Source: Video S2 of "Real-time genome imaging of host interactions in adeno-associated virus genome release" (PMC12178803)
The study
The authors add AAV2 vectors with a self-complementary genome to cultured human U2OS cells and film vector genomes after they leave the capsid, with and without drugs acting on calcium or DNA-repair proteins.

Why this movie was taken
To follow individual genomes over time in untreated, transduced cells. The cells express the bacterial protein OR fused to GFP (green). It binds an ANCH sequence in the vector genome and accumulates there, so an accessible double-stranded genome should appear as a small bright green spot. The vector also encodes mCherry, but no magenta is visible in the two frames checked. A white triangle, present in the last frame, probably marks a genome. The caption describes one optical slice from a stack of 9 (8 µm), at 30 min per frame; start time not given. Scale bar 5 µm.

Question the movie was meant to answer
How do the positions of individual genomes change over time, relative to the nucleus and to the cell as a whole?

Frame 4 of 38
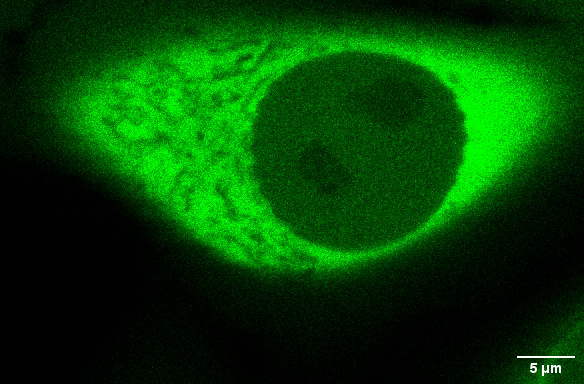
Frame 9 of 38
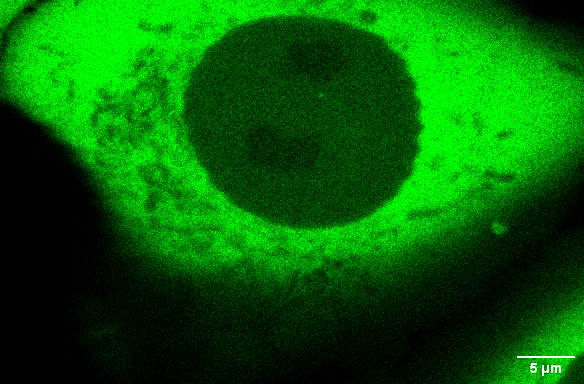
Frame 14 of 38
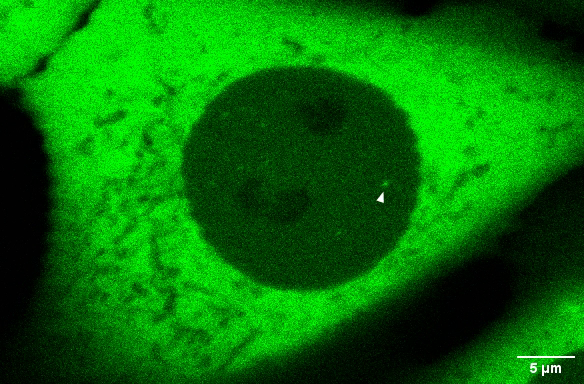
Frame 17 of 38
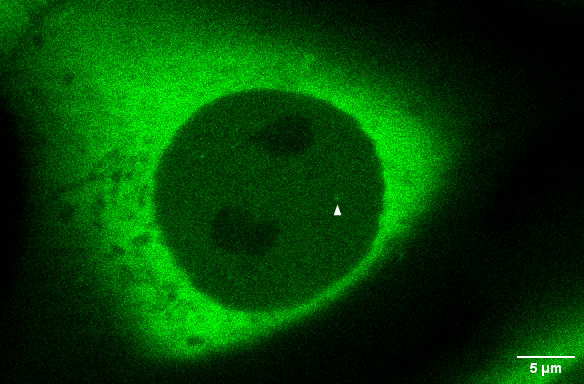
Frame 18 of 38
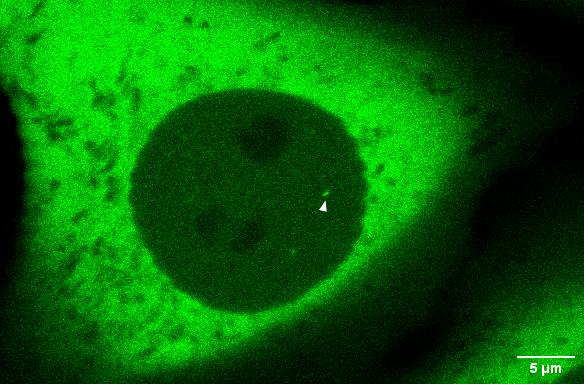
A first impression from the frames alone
Nuclear rocking looks like a slow sawtooth with a recurrence of about 5-6 h. The notes report reversals, but the timing over the whole movie suggests a rhythm. By eye, the nucleolar line tilts about 44° from vertical at frame 4, 17-20° at 9-11, 36° at 13, -6° at 21, 22° at 26, 1° at 33 and 32° at 38. Extremes of the same sense are about 4.5-6.5 h apart at 30 min per frame. Counterclockwise swings mostly take longer (about 2.5-4 h) than clockwise returns, much of which happens within about an hour. Nuclear rotation driven by motors and cytoskeleton is known. A repeated slow wind-up with faster recoil would suggest elastic loading of the nucleus. Only two to three cycles are seen, and nucleoli cut at changing depth add error.

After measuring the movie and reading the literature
Cell nucleus rocks back and forth irregularly
Over about 19 hours the nucleus of one cultured human cell truly turned back and forth by 20-45 degrees, carrying nucleoli and viral genomes with it, but there is no good evidence of a clock-like rhythm or of a slow wind-up followed by a fast recoil.

The first reader saw the nucleus of one AAV-treated U2OS cell rock and suggested a 5-6 h sawtooth: slow counterclockwise winding, then quicker clockwise recoil. The decisive tests, many cells at short intervals with 3D tracking and inhibitors, cannot be run on these files. I tested motion, rhythm and asymmetry in this one cell.

The motion is real. Segmenting both nucleoli in 38 of 38 frames gave line angles of 46° (frame 4), 19° (10), 35-38° (12-13), -4.5° (21), 22° (28), 1° (33) and 31° (38), close to the reader's. The lower nucleolus splits in some slices, so I measured rotation again from the genome spots alone. The two agree from frame 12 (r = 0.87 over 26 intervals; SD of difference 2.8° in 20 intervals with two or more matches). Earlier swings lack this check. Nucleoli and genomes turn together, while by eye the cell outline does not.

The rhythm is not established. Troughs are 5.5 and 6 h apart, but peaks 4 and 8 h. A small autocorrelation peak at 5.5 h is matched by about 4-6% of random surrogates, before allowing for choosing the lag afterwards. Spectral power and regularity are ordinary for random confined motion.

The sawtooth is not supported, within limited power. In its favour, 2 of 3 clockwise swings have higher mean speed than the counterclockwise ones. But steps are similar (5.4° and 5.9°, p = 0.53), the largest 1.5 h changes are 25° and 27°, and only 1 of 3 clockwise returns takes about an hour; that one includes a slice change. A clear sawtooth with 3° noise would be caught at most half the time.

Figure 4A appears to show the same cell to 24 h (r = 0.95 over 8 panels, by-eye positions). After the movie the pattern swings about 31° counterclockwise in two hours and about 15° more in the next two, which slow winding would not predict. The low angle at 24 h does fit a 6 h recurrence, so that evidence cuts both ways.

The paper attributes displacement to whole-cell movement and plots an edge-to-centre ratio, which cannot register rotation. Rotation is visible in the source but, in the passages found, undescribed. In Video S1 another nucleus wobbles by about ±20°.

The nearest paper opened, PMC3972233, concerns oscillating nuclear translation; nuclear rotation by dynein is in print by title, unopened. I conclude this is irregular rotation of a known kind, cause untested. A noisy 5-6 h oscillator remains possible at about 10%.

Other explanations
1. Noisy or damped oscillator of about 5.5-6 h, about 12%. For: trough gaps 5.5 and 6 h; side peak at lag 11; low angle at 24 h in Figure 4A. Against: peak gaps 4 and 8 h; power and regularity ordinary for random surrogates; one cell, 2-3 cycles.

2. Elastic wind-up and recoil sawtooth, about 4%. For: the 10-12 clockwise return (18.8°/h); 2 of 3 clockwise swings faster on average. Against: equal step distributions; equally large counterclockwise bursts; the fast counterclockwise run after 20 h. The 11-12 step (15°) coincides with a slice change that splits the lower nucleolus and has no foci check. Power is limited.

3. Slice or nucleolar-shape artefact, under 5% for the rocking as a whole, but open for details before frame 12. For: the lower nucleolus splits in frames 12, 14-16, 18 and 21-22, and foci disagree by up to about 7° there. Against: foci agreement; the pattern also turns in the maximum projections of Figure 4A.

4. Whole-cell, camera or stage rotation, under 5%. Against: by eye the cell edges do not turn with the nucleus. Cytoplasmic flow was not measured.

5. AAV effect: no support and not testable here. Figure S3C shows changing nuclear orientation in a plasmid-transfected cell (by eye); I found no time-lapse of an untransduced interphase cell.

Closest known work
Nearest paper opened (passages only): PMC3972233. Glioma nuclei or whole cells move periodically along adhesive lines, with dynein (C6) or actomyosin (U87) involved. Same: back-and-forth nuclear motion over hours, cells classed as oscillating or irregular. Differs: translation on patterns, not rotation; one movie legend notes the nucleus does not rotate during oscillation.

PMC2819424, Levy and Holzbaur 2008, 'Dynein drives nuclear rotation during forward progression of motile fibroblasts' (title seen in the reference list in a check, not opened). Same: interphase nuclear rotation. Its timing was not checked.

Gerashchenko 2009, 'Dynein is a motor for nuclear rotation while vimentin IFs is a brake' (same list, not opened).

Left as new: only an angle trace of one U2OS nucleus over 19 h; no new kind of motion. The rating 'already known' rests on these titles and established knowledge. Searches in checks found no hour-scale rotational sawtooth, but retrieved few nuclear-rotation papers, so this absence is weak.

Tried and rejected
The first segmentation missed frame 19 and damaged frame 3; a second script failed. Both were replaced by radial edge tracing. Not supported: step asymmetry (ranks, skew, window maxima, with simulated power), a strict period (spectrum, interval spread, autocorrelation against three random models), coupling to nuclear translation. Nuclear-outline angle was unusable (nucleus too round). Angle correlates with position (0.67 with x, -0.63 with y) and area (-0.51), but all drift slowly, so no coupling is claimed or excluded. Registration in Video S1 recovered known test rotations but scored only 0.54-0.66 after frame 21.

